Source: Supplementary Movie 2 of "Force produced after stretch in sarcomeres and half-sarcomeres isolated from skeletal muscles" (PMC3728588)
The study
The authors take single myofibrils from chemically permeabilised rabbit psoas muscle, catch one sarcomere or half-sarcomere between two calibrated glass micro-needles, and measure force from needle displacement during calcium activation, with or without an imposed stretch.

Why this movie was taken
The text cites it for the half-sarcomere preparation, in which the needles pierce the myofibril between the Z-line and a point externally adjacent to the M-line; Movie 1 is the single-sarcomere counterpart. One greyscale panel, no fluorescent marker. The paper's imaging is phase contrast with a ×100 oil lens and a further 1.5× magnification, at about 10°C. The banded strand is the myofibril; the two dark tapered shapes entering from the left and right are the needles. The caption does not say which step is filmed (capture, activation or stretch), or which solution is present. Frame interval and scale are not given.

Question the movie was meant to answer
How is a half-sarcomere held between two micro-needles, and what do the needles and the myofibril segment between them do during the recording?

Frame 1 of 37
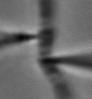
The preparation is a single rabbit psoas myofibril, a chain of sarcomeres stripped of membrane control, so that the bath solution sets its calcium. In each half-sarcomere, myosin filaments reach from the M-line toward thin filaments anchored at the Z-line, while titin links the Z-line to the thick filament as a molecular spring. Calcium binding to troponin lets myosin heads pull the Z-line toward the M-line. The needles are calibrated so that their displacement reports that force; in a related single-sarcomere preparation one needle is compliant and the other rigid (PMC4453107). Isolating a half-sarcomere lets the authors ask whether force added by stretch arises within this unit or needs neighbouring halves of unequal length.

The myofibril already appears captured. Its dense A-bands look dark in phase contrast, with paler I-bands between. The upper needle's tip meets an A-band just to the outer side of its middle, as expected beside the M-line. A faint stripe crosses the next I-band and is probably the Z-line. The lower needle crosses beyond that stripe, probably over the near end of the next A-band, whose dense material reappears on its far side. The needle gap is therefore nearer 0.85 of a sarcomere than one half. The strand kinks by about 20° at the lower needle, probably because the needle deflects it. One frame cannot show whether the segment is relaxed or activated, or how much force it bears.

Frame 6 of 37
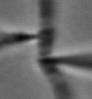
The held segment stays in mechanical balance: whatever pull its filaments exert is matched by the needles, and their separation varies by no more than about 3% here, with no trend. The lower needle wavers slightly, then returns, too little to count as shortening. The A-band edge, the faint stripe that is probably the Z-line and the paler I-band around it also hold their places, so there is no visible extra sliding of thin filaments into the thick-filament array.

An onset of calcium activation should draw compliant needles together, and an imposed stretch should part them; neither occurs over these frames. That fits a relaxed segment, with titin probably carrying any small tension, but equally a steady contraction in which cycling crossbridges hold constant force. The unchanged contacts and kink show no sign of slip or tearing, as a force reading requires.

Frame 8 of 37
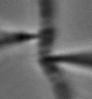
The needles close by about 5%, but the half-sarcomere between them probably does not shorten. The lower needle moves toward its partner in two successive steps, while the upper one shifts much less and in the same direction. The distance from the middle of the A-band to the probable Z-line changes by only about 1%, within what can be resolved. Most of the loss lies between that stripe and the lower needle, in the stretch of strand reaching into the next half-sarcomere.

The whole strand is carried the same way as the lower needle, most at the needle, less at the Z-line and the held A-band, and least in the sarcomere beyond the upper needle. That gradient is what a needle pushing on the strand would produce. Crossbridges activated along the strand should instead draw the sarcomeres beyond the upper needle inward, toward the lower needle, which does not happen. Needle vibration or handling is therefore more likely than contraction, although a weak local pull remains possible. The kink persists and the strand is intact.

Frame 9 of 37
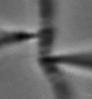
The held segment regains the length it lost, so the approach in the last note was a brief swing of the needles and not the start of a contraction. Both needles contribute almost equally: the lower one moves back outward and the upper one moves away from it, widening their separation by about 6%, roughly to its earlier value. The distance from the mid-A-band to the probable Z-line stays the same. Filament overlap inside this half-sarcomere therefore probably does not change, and the length is restored mostly beyond the Z-line and at the upper contact.

The A-band beside the upper needle follows that needle only part of the way, so the contact or the A-band's edge may be giving slightly. The strand also shifts sideways by a trace, which axial filament pull would not readily cause. Needle vibration, bath flow or handling explains both directions most simply. The change is too small and isolated to call an imposed stretch.

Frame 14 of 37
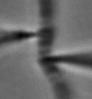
The held segment keeps a nearly constant length, with no sustained contraction or stretch. The upper needle continues to shift steadily outward along the myofibril, away from the probable Z-line. The lower needle then follows in the same direction, so the gap widens by about 3% and settles within about 2% of its starting value. The held A-band follows its needle only about half as far, so the upper contact creeps slightly along the A-band, farther to the outer side of its middle; slip or shear at the pierced edge could do this. The distance from mid-A-band to Z-line shows no lasting change, so filament overlap there is probably unchanged.

Crossbridge force within the segment would pull the two needles toward each other, and a clear stretch would part them lastingly. A one-way shift of the upper needle with the strand trailing behind suggests drift or adjustment of that needle, or bath movement. Both contacts and the kink persist, so the strand is still held, but calcium state and absolute force remain unknown.

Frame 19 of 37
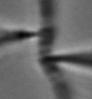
The held segment remains nearly isometric, with no sustained filament sliding. The gap between the needles fluctuates by only a few percent; the lower needle's small approach in the latest frames is no larger than earlier jitter that reversed. The upper needle is now almost still along the strand while the lower one keeps fluctuating, so the lower needle may be the more compliant of the pair. The myofibril and both needles also sway sideways together by a small amount, which crossbridges pulling along the filament axis would not readily produce; vibration is more likely.

The neighbouring sarcomeres now offer a better clue to calcium state. Clear I-bands persist between their A-bands on both sides of the held segment. If these sarcomeres were free to shorten, activating calcium should pull their thin filaments inward and narrow those I-bands, even while the needles resisted shortening between them. Their steady banding therefore favours a relaxed preparation. The test is not decisive, because the strand's far ends are out of view and may be anchored, which would keep outer sarcomeres extended.

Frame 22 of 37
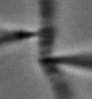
The held segment lengthens by about 7%, to the widest separation so far, roughly 8% above the first frame. About two-thirds of the gain comes in the first step, and the rest follows in the latest frame. The lower needle makes nearly all of this movement while the upper one stays still. It reverses and slightly exceeds the last note's approach.

The probable Z-line, seen as a faint stripe in the I-band, separates two parts of the segment. From the mid-A-band to this stripe the half-sarcomere lengthens by only about 2%, near the limit of what can be resolved. From the stripe to the lower needle the gain is over 10%. Most of the change therefore falls in the piece of the next half-sarcomere caught inside the needles, or in give at the lower contact, with little change in filament overlap on the M-line side. Falling force on a compliant needle would let it move outward, but so would movement of its mount or the bath; its shaft and tip move together, as either would cause over such a short visible length. The outer I-bands stay open, which still favours relaxation without proving it.

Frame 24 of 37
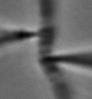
The held segment shortens by about 5%, one-third in the first step and two-thirds in the latest, undoing most of the lengthening in the last note. The lower needle makes the approach while the upper one stays still and its A-band shifts only slightly. The distance from mid-A-band to the probable Z-line does not change, so the loss falls between that stripe and the lower needle. Crossbridge pull could slide filaments there, but the size matches earlier swings that reversed.

The needle tip also draws back very slightly across the strand, and the adjoining dense material shifts along the strand with the needle. The needle and this part of the strand are therefore moving together, probably through vibration or handling, with the half-sarcomere nearer the M-line carried along unchanged. The next A-band beyond barely moves and the outer I-bands remain open, so nothing yet shows the whole strand activating. The contact still appears to grip, though tiny slip cannot be excluded.

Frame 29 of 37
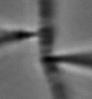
The needles hold the captured segment at nearly constant length while the free sarcomeres beyond the lower needle swing beneath it. The next A-band moves sideways steadily, away from the lower needle's shaft, and the kink becomes shallower. The distance between the needles flickers once and recovers, so there is no sustained filament sliding within the segment.

The tail appears to pivot at the contact, where the dense material beside the needle moves much less. This fits a secure grip that largely shields the segment from movement outside it. Crossbridges pull along the filaments, so a sideways swing more likely reflects bath flow, movement of the unseen far end, or handling. Rising tension between anchored ends could also straighten the strand, and the tip's apparent slight retreat leaves that open. However, the I-band beyond the needle stays clearly open and the needles do not draw together, so activation gains little support.

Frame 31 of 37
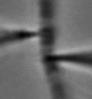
The held segment shortens by about 3–4%, within the range of earlier swings. The lower needle makes the whole movement while the upper one stays still along the strand. The A-band between them keeps its length and both outer I-bands remain open. However, the A-band beyond the upper needle creeps slightly inward and the I-band beside it narrows by about 4%, to its narrowest so far, which may be a first hint of shortening there.

The lower needle's shaft moves at least as far as the tip gripping the myofibril. Crossbridges pulling on the tip should not move the shaft further than the tip, so this leans toward movement of the mount, with the strand perhaps holding the tip back; the difference is small.

In the latest frame the tip also draws back across the strand, and the myofibril edge goes with it, making the kink shallower. This time the contact moves while the next A-band barely does, the reverse of the tail swing in the last note. The grip appears to hold; calcium state remains undetermined.

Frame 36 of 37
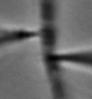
The outer sarcomeres on both sides are now shortening, the best evidence so far that calcium activation has begun. The A-bands beyond each needle creep toward the held segment over several frames, and the I-bands beside them narrow by a similar amount, about 15% on each side. Beyond the upper needle, where neighbouring A-bands can be compared, sarcomere spacing falls by roughly 6% over these frames. Approach from opposite sides is hard to explain by drift or bath flow, but is expected if crossbridges pull thin filaments inward. Recoil of stretched titin after slackening of the far ends could also do this, though the strand stays straight rather than buckling.

The held segment shortens less, by only about 2%, through a small inward movement of the lower needle. That alone is within earlier jitter, but it is steady and coincides with the outer shortening, which suggests that the needles are resisting contraction. The strand also shifts sideways with the lower tip, away from the upper needle, and the dark bridge joining that needle to the A-band becomes thinner, so the upper contact may be loosening. My earlier leaning toward relaxation probably no longer holds here.

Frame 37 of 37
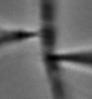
The outer sarcomeres keep shortening on both sides, so the change in the last note has not reversed like the earlier jitter. The A-bands beyond both needles each edge a little further inward, by similar small amounts, and the I-band beyond the lower needle narrows by a further 5% or so. Persistence on both sides fits crossbridges sustaining contraction, but one more frame cannot exclude titin recoil after slackening of the far ends.

The held segment remains nearly isometric: the needles approach by about 1%, and the A-band between them keeps its length. Shortening outside the needles while the segment between them barely changes is what restraint by the needles would produce.

The upper needle draws back slightly across the strand, and the A-band follows only part of the way. Axial filament pull would not do this, so handling or vibration is more likely. The contact, already thinned, may be loosening further, although a small focus change could make the thin tip look shorter. No detachment, tearing or clear imposed stretch is visible by the end, and the half-sarcomere's exact boundaries and force remain unresolved.

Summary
The myofibril is a chain of permeabilised sarcomeres. When calcium is supplied, crossbridges slide thin filaments toward the M-line, titin resists extension, and needle displacement reports the force.

The segment was already captured in frame 1. From frames 8 to 15 the upper needle shifted outward along the strand and then stayed still; the held A-band followed only about half as far. The lower needle fluctuated throughout, so it may be the more compliant one. The needle gap rose about 8–10% by frame 22, in partly reversing steps. Where the probable Z-line can be seen (most frames to 33), its distance from the mid-A-band stayed within about 5%, with no trend, so most gap changes fell beyond it, near the lower needle. I-bands in the outer sarcomeres stayed open, which favoured relaxation. From frames 25 to 31 the free tail swung and the kink became shallower, probably through handling, drift or tension.

From about frame 29 beyond the upper needle, and frame 32 beyond the lower, the outer sarcomeres shortened steadily. By frame 37 the sarcomere beyond the upper needle was about 10–12% shorter than at the start, and the I-band beyond the lower needle had narrowed by about 16%. The needle gap ended about 12% below frame 22 and about 5% below frame 1. Late contraction is plausible, but mount movement, slip at either contact and passive recoil remain possible. No frame interval is given, so rates are unknown.

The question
The movie answers this partly. It shows the grip: two opposed needles contact the myofibril, one just outside the middle of an A-band and the other at a kink. They stay engaged and nearly isometric, with a late approach of the lower needle (frames 27–37) and no clear imposed stretch. The upper contact thins late in the movie.

It does not verify the half-sarcomere boundaries. The needle gap spans about 0.8–0.9 of the neighbouring sarcomere spacing, more than the expected half, because the lower needle lies beyond the probable Z-line. In the companion single-sarcomere movie, both needles likewise sit well outside the Z-lines, and late in that recording the needles close by about 3% while the sarcomere between the Z-lines shortens by about 5%. The similar late change there fits activation during both recordings, but neither reports calcium, and force cannot be read from these frames.

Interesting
1. The sarcomeres on both sides of the held segment shorten late, with the A-band beyond the upper needle apparently preserved. This could be crossbridge-driven sliding that begins while the needles restrain the held segment. Confidence is high for I-band narrowing on both sides, moderate for activation. Repeating it with timed solution exchange, with and without a myosin inhibitor such as blebbistatin, would separate contraction from titin recoil.

2. A faint stripe crosses the I-band between the needles from the first frame, midway between neighbouring A-bands, and dense material continues beyond the lower needle. The stripe is probably the Z-line, so the segment would include one half-sarcomere plus part of the next. Confidence is moderate to high, since the companion movie shows matching stripes on both sides of its A-band. Labelling α-actinin and myomesin in a held segment would test it.

3. The tail straightens and its A-band looks about a quarter narrower by frame 37, with most of the narrowing during the swing and before most of the outer shortening. In relaxed psoas myofibrils stretch narrows the A-band (PMC4832248), but here the tail shortens, so stretch alone does not fit. The A-band's edges also sharpen, which suggests rotation or a change of focus; lattice compression by active tension could contribute. Confidence is high for straightening, low for its cause. Tracking the far ends and focus while measuring force during activation would help.

